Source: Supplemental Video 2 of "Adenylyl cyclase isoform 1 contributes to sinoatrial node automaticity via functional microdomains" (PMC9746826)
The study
The authors ask which adenylyl cyclase (AC) isoforms, the enzymes that make cAMP, matter in mouse sinoatrial node (SAN) cells, the heart's pacemaker. They use knockout mice and local gene silencing, with and without the β-adrenergic agonist isoproterenol (ISO).

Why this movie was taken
It shows live SAN tissue freshly dissected from a mouse whose SAN was painted in vivo with liposomes carrying a CRISPR/Cas9 construct against AC I. The mouse expresses the calcium indicator GCaMP8 under the Hcn4 promoter, so green marks SAN cells and brightens when calcium rises. Light-sheet microscopy, tissue kept at 37°C; one panel, green only (the construct's mCherry reporter is not shown). Controls, not in this movie, received a scrambled sequence. Scale bar 10 µm. A clock is printed at lower right, but it reads 0:05:42 in the first frame and 0:00:14 in the last, so timing is unsure. It is not stated whether ISO is present.

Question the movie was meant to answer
What do calcium signals look like over time in SAN tissue after AC I silencing?

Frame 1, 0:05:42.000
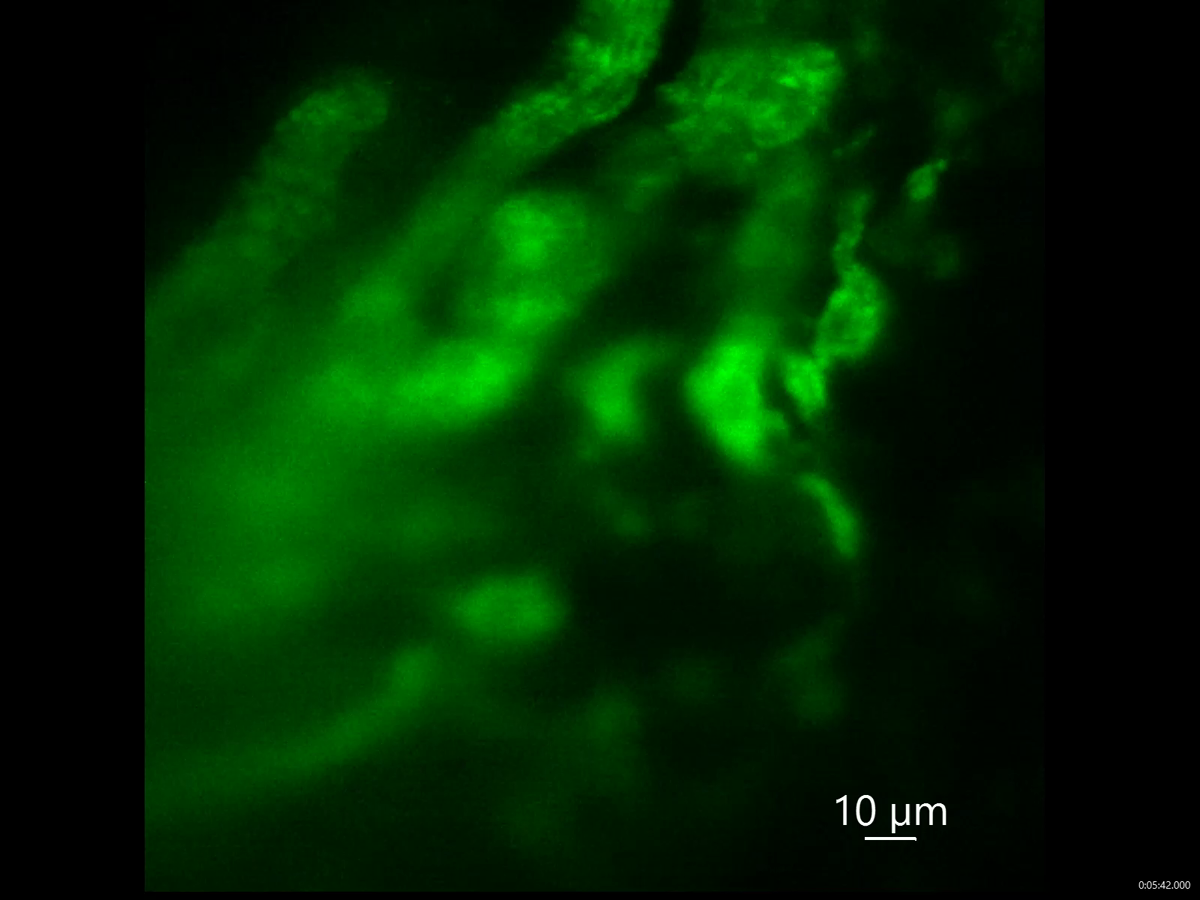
This is the heart's pacemaker: sinoatrial node cells embedded in connective tissue and other cells that lack Hcn4 and so stay dark. GCaMP8 picks out elongated cells or strands running roughly parallel, about 10-15 µm wide, beside shorter, rounder bodies and small irregular ones joined by a thin process at the tissue edge, whose identity is uncertain. The deeper strands are blurred, so their brightness may mix several cells.

From other work, each node cell fires spontaneously: HCN4 current and local calcium release from the sarcoplasmic reticulum drive diastolic depolarization, then L-type channels trigger a whole-cell calcium transient that gap junctions help synchronize. cAMP speeds this by acting directly on HCN4 and, through PKA, on calcium channels and calcium cycling. AC I is stimulated by calcium-calmodulin, so it can couple calcium back to cAMP. Silencing it tests whether that loop sustains beating; slower or weaker transients would be the expected effect if it does, though in vivo delivery may not edit every cell.

At this instant the cells hold unequal GCaMP8 signal, brightest in a few compact bodies and dim in the lower strand. That could reflect calcium level, indicator expression or depth; one frame cannot show who is firing, or a rate.

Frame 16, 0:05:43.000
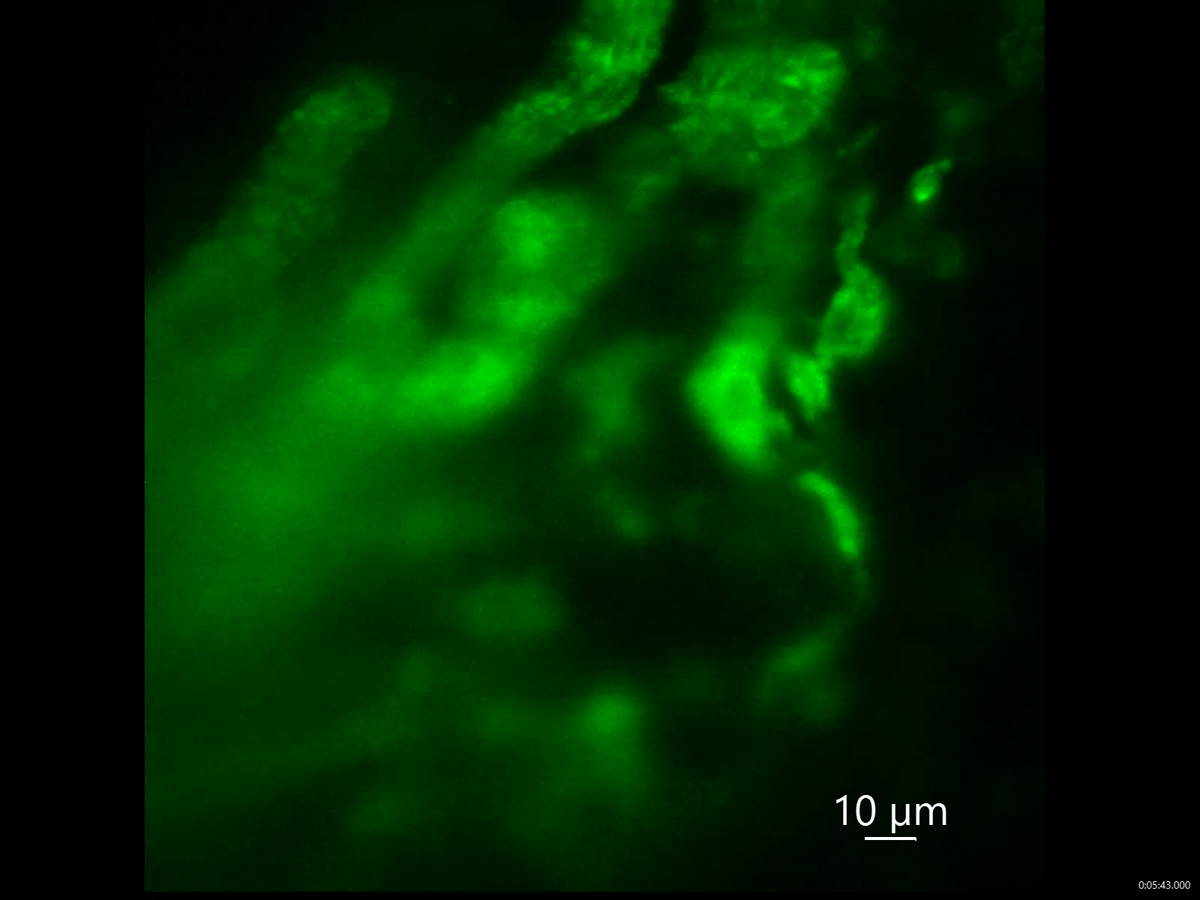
Calcium is now changing cell by cell rather than across the whole node. The oval cell beside the lower strand, the end of that strand and the crescent-shaped cell in the middle of the tissue all lose much of their GCaMP8 signal, while a body deeper below them, the thin curved process at the tissue edge and a small body farther along that edge brighten. The large strands and the brightest compact cell hold nearly steady. Indicator content cannot change this fast, so part of the earlier unevenness was probably calcium.

The dimming cells are probably clearing calcium through SERCA and the sodium-calcium exchanger, while the others are in a rising or raised phase. Opposite changes suggest that these cells are out of phase or weakly coupled. However, the edge structures shift by under 1 µm, so movement in depth could contribute to the blurred bodies' changes. Mouse node cells normally fire several times per second, so images a nominal second apart can miss whole beats, and neither rate nor an AC I effect can be read here.

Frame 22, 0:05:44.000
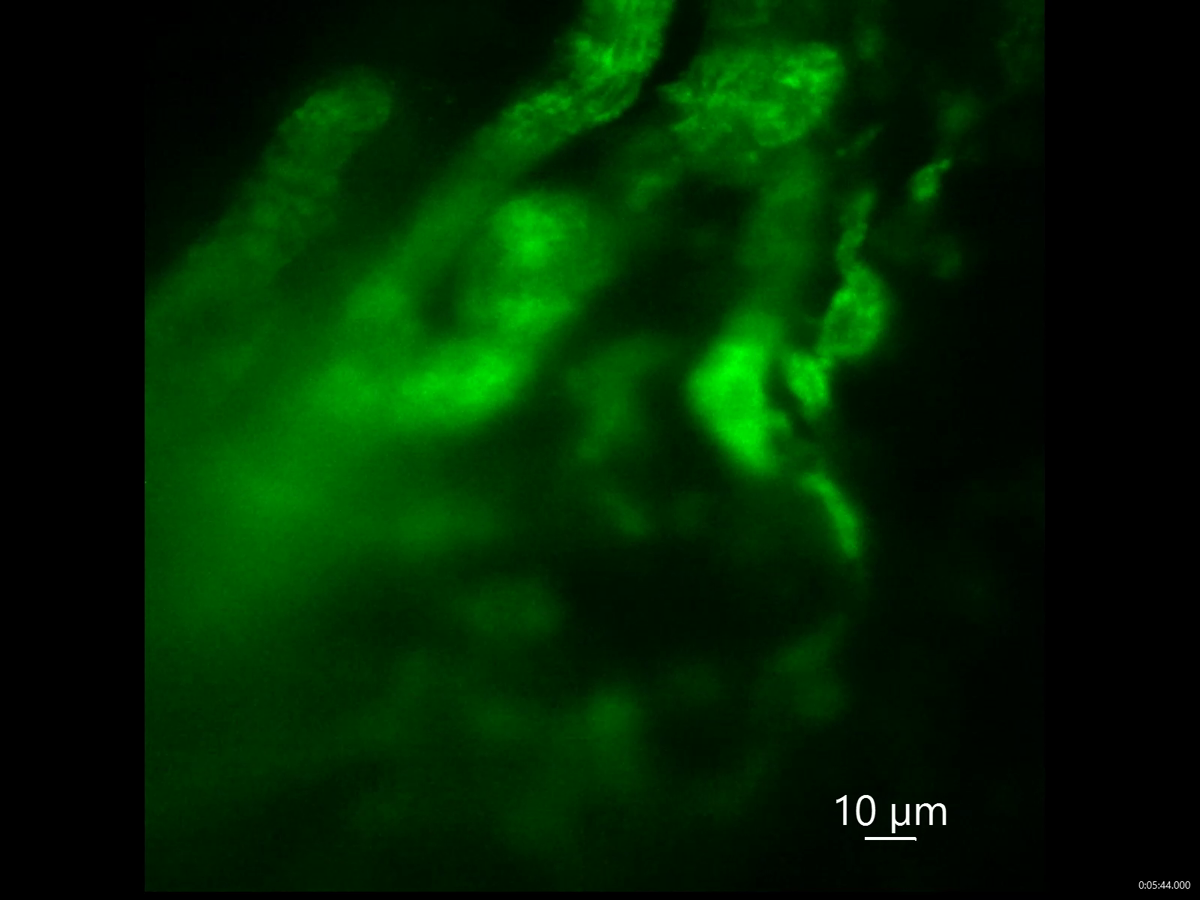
The cells that had gained calcium are now losing it, so their rise was transient. The deeper body below the middle of the tissue, the curved process at the edge and the small body farther along it all lose GCaMP8 signal. The blurred body at the lower edge dims too, and the oval cell declines further. SERCA refilling the sarcoplasmic reticulum and calcium extrusion by the exchanger probably account for the fall, at least in the node cells.

The dimming is regional: the upper strands, the broad textured cell and the brightest compact cell stay nearly constant and equally sharp. That argues against a focus shift of the whole tissue, though local contraction could still move the blurred lower cells out of the light sheet. With several cells falling together, the earlier opposite changes are weaker evidence of poor coupling; they may be samples from different phases of a beat. The steady cells could be quiet or caught at similar phases, so no rate or AC I effect follows.

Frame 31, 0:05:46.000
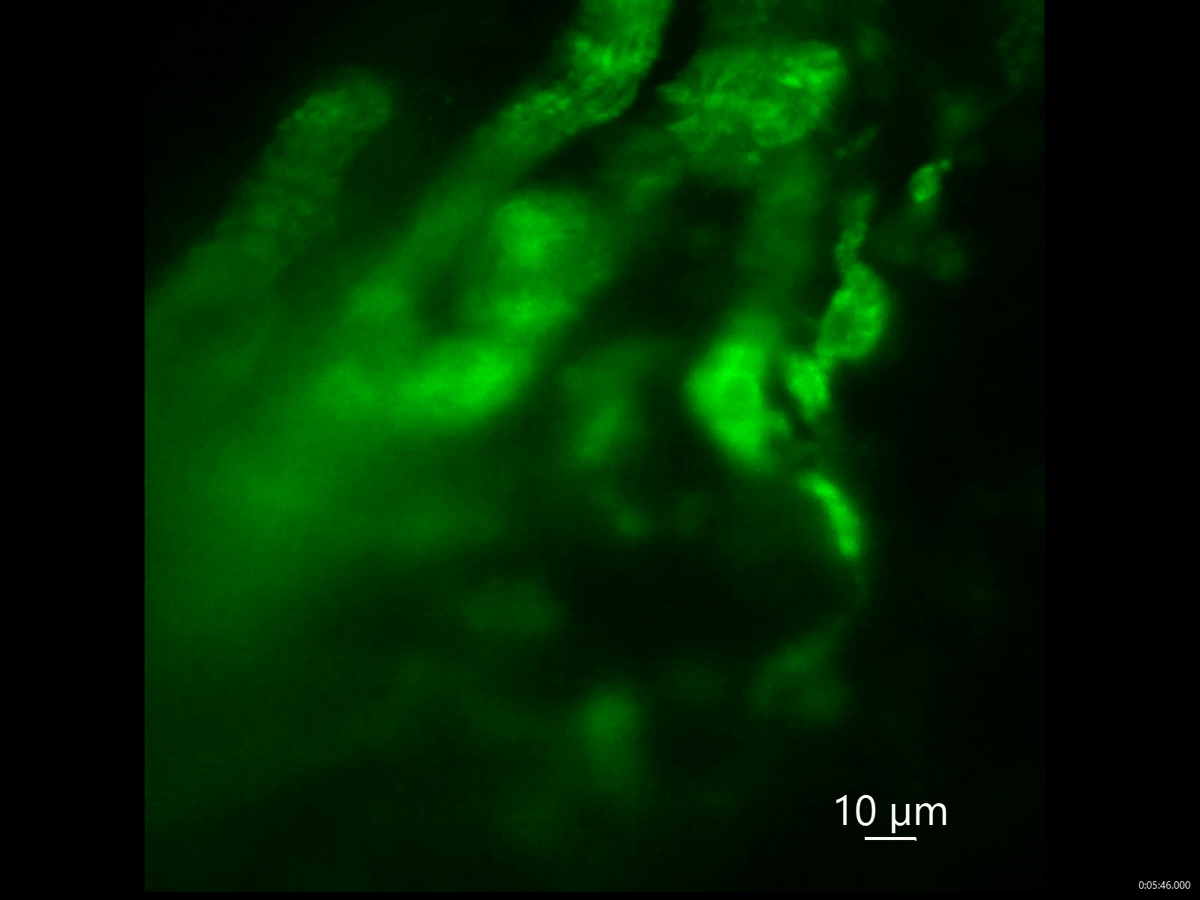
Calcium has risen again in the cells that had just cleared it, so at least some of this tissue produces repeated calcium signals. GCaMP8 signal stays low in the curved edge process, the small body farther along that edge and the blurred body at the lower edge, then climbs in all three within one nominal second. For all three this is a second rise, about three to four nominal seconds after the first. The crescent-shaped cell also recovers, mainly in its lower half.

These joint rises suggest a shared trigger, probably a beat reaching neighbouring cells, with L-type entry and sarcoplasmic reticulum release raising calcium. However, the lower parts change shape slightly as they brighten, so contraction could also be carrying them into the light sheet, and the crescent's one-sided gain need not be a local release.

The oval cell and lower strand stay low meanwhile, so they do not share this rise, and the upper strands hold steady. The spacing of the rises may be aliased, so it gives neither a beating rate nor an AC I effect.

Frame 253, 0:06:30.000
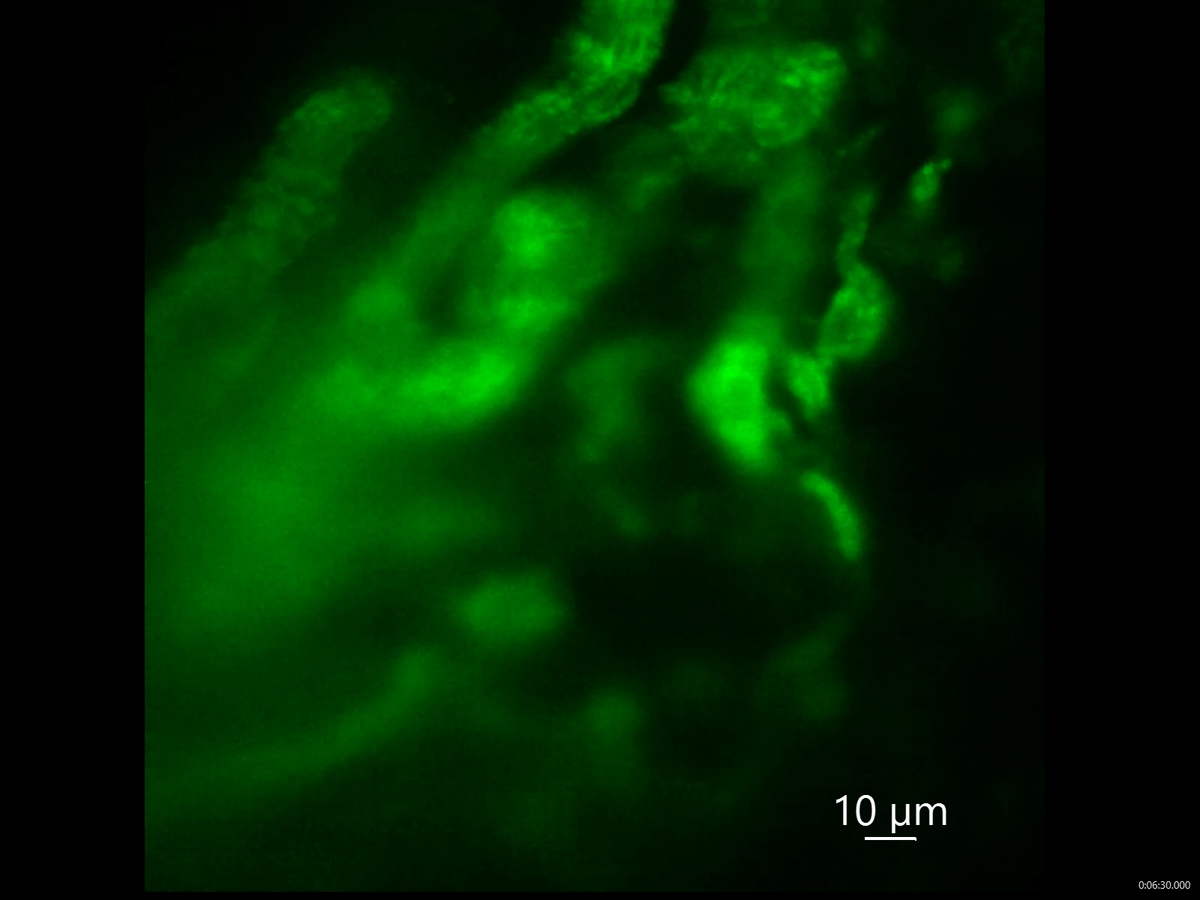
The brightest compact cell has just passed through a long calcium elevation of its own. From about 5:55 its GCaMP8 signal rises at its upper end, crosses the roughly 28 µm cell within about two nominal seconds, stays saturated for about twelve and then fades to its earlier level. A front moving along an unmoved outline suggests regenerative store release, through ryanodine or IP3 receptors; the plateau probably needs continued calcium entry or slow clearance. The small bodies beside it do not follow, and the oval cell shows nothing so long, so this may not be a beating pacemaker cell.

The oval cell and thin lower strand rise and fall together about every six nominal seconds, including now, which suggests a shared trigger, probably through gap junctions. The oval cell keeps its outline, favouring a calcium change over movement. The lower-edge body cycles faster, about every 3.7 nominal seconds. The crescent-shaped cell releases calcium locally, starting sometimes at its lower end and sometimes in its upper part. A blurred cell above the pair brightens only occasionally.

The upper strands stay nearly steady. AC I silencing, however complete here, has not abolished this activity, but no effect on rate can be read without a control.

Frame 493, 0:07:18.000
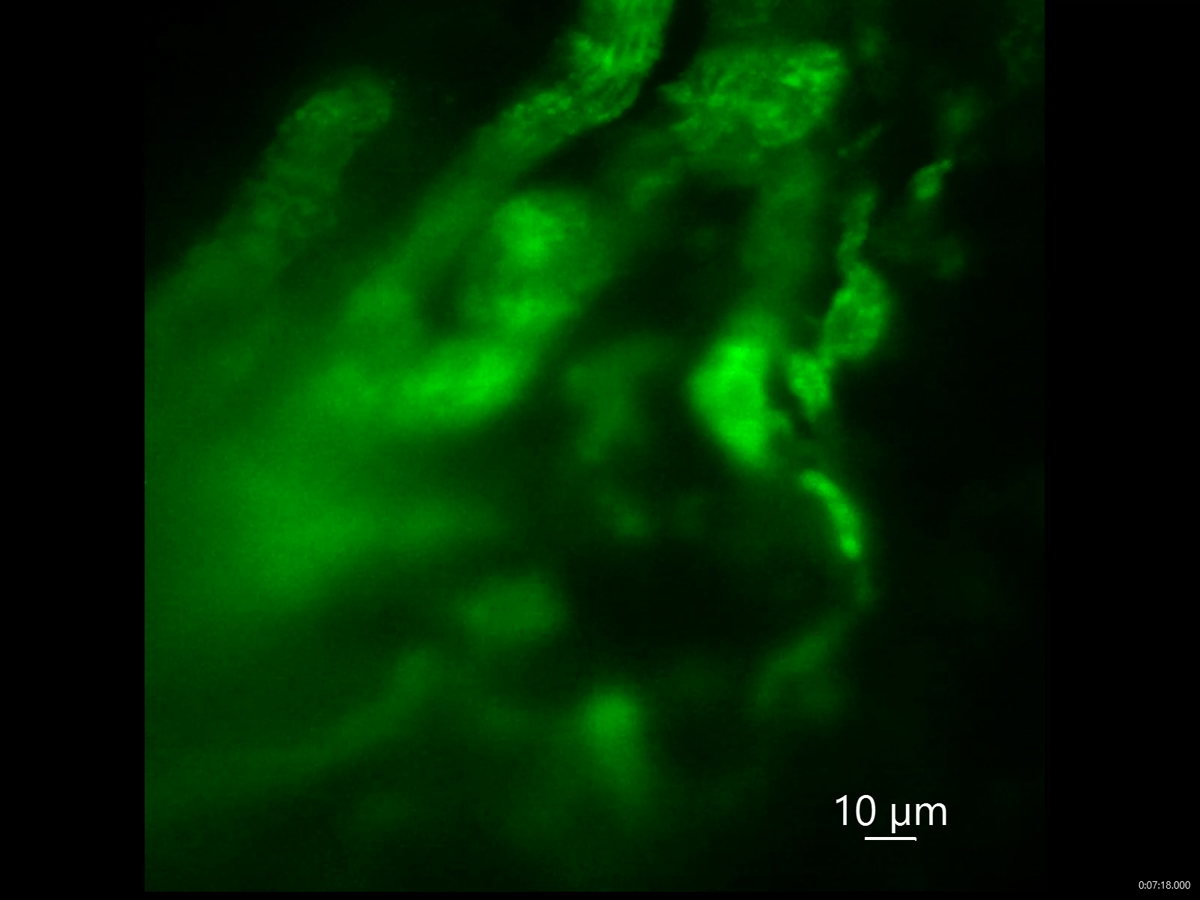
Two calcium rhythms run side by side in the node, and their order is not fixed. The oval cell and thin strand rise together about every six nominal seconds, eight times in this interval, and have just peaked. As they fade the blurred body at the lower edge and the curved process brighten, but these rise about every 3.7 nominal seconds, so on other beats they lead the pair or rise with it.

Sparse sampling alone would not explain this: if both groups answered every beat of one pacemaker, they would show the same apparent rhythm. Separate drive or blocked conduction between them is more likely; in other node imaging, cells firing at different rates, or not firing at all, lie close together (PMC9780451). The curved edge process shifts slightly in step with the faster rhythm, so contraction probably adds to its signal.

The crescent-shaped cell keeps releasing calcium in short bouts, beginning in its upper part at about 6:33 and near its lower end at 6:37, so it has more than one release site. The blurred cell above the pair brightens about one nominal second before the pair's latest rise, but only now and then otherwise.

The compact cell is quiet and the upper strands are nearly steady. An AC I effect on rate remains unresolved.

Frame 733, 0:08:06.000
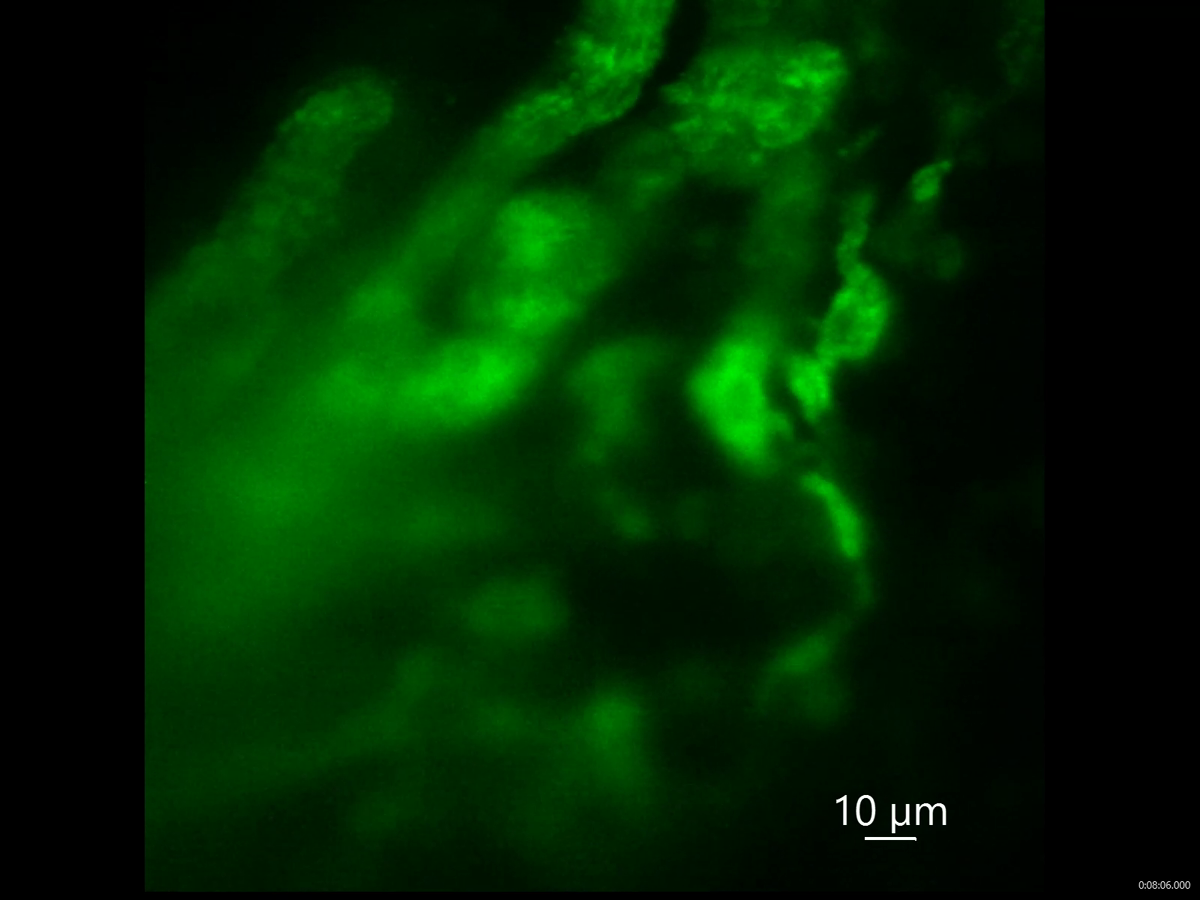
The brightest compact cell has fired a second long calcium elevation, about 86 nominal seconds after the first, and this time the wave runs the other way. From about 7:21 GCaMP8 signal saturates at its lower end and reaches its upper end about two nominal seconds later; the plateau lasts about thirteen and then clears. Opposite directions mean either end can ignite, as expected for release spreading between stores, and the cell's own refilling may set the long interval.

The other cells keep their separate rhythms through this. The lower-edge body and curved process peak while the oval cell and thin strand are low, then about three nominal seconds later peak again together with the pair, so their phase drifts. The pair still moves as a unit: low for several nominal seconds, up abruptly, then largely faded within about one. A fast rise without movement of the oval cell fits channel entry plus sarcoplasmic reticulum release, followed by clearance.

The blurred tissue above the pair peaks strongly at about 7:41 and weakly later, so it is irregular rather than silent. In the crescent-shaped cell, release begins in the upper part at about 7:31 and at the lower end two nominal seconds later. The upper strands hold steady, and without a control none of this can be assigned to AC I loss.

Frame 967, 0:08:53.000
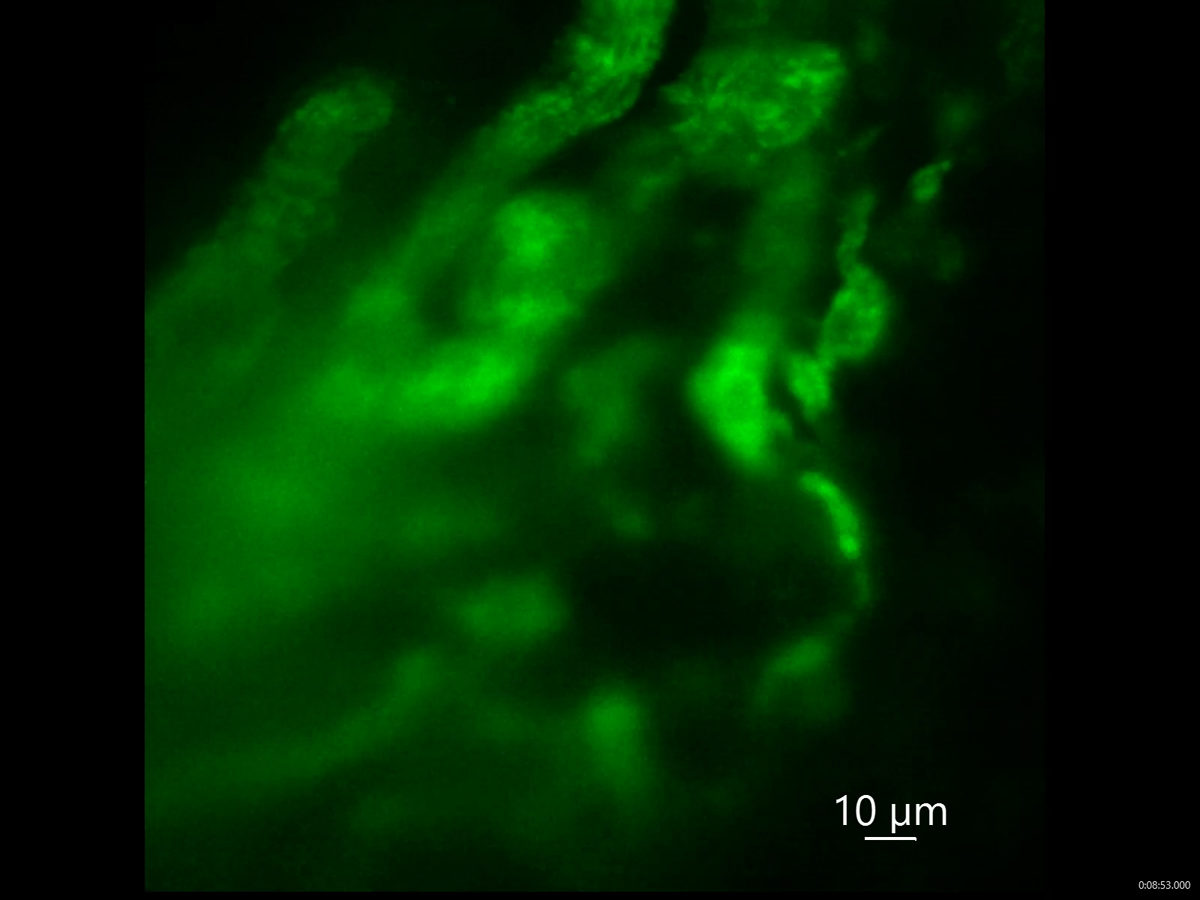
The node's cells keep cycling calcium after another 47 nominal seconds, and the lower cells still hold no fixed phase. The oval cell and thin strand peak together while the lower-edge body is low, then fade as that body and the curved process brighten. One cycle earlier, the lower-edge body peaked about one nominal second before the pair and again about three after it. The pair rises about every six nominal seconds and the lower-edge body about every 3.7, which supports separate rhythms with little coupling between them.

The small edge body changes shape and the curved process lengthens at the brighter phase, so contraction probably adds to the signal there; the oval cell stays in place, making its swing more likely true calcium release and clearance.

Local, brief releases continue elsewhere. The upper end of the strand above the compact cell lights alone at about 8:13, the small body far along the edge flashes at about 8:24, and the crescent-shaped cell releases in its upper part and lower spot together at about 8:23. Such isolated events fit store release that is not triggered by a shared action potential. The compact cell is quiet and the large strands are unchanged, so calcium handling shows no visible rundown, but any AC I effect needs the scrambled control.

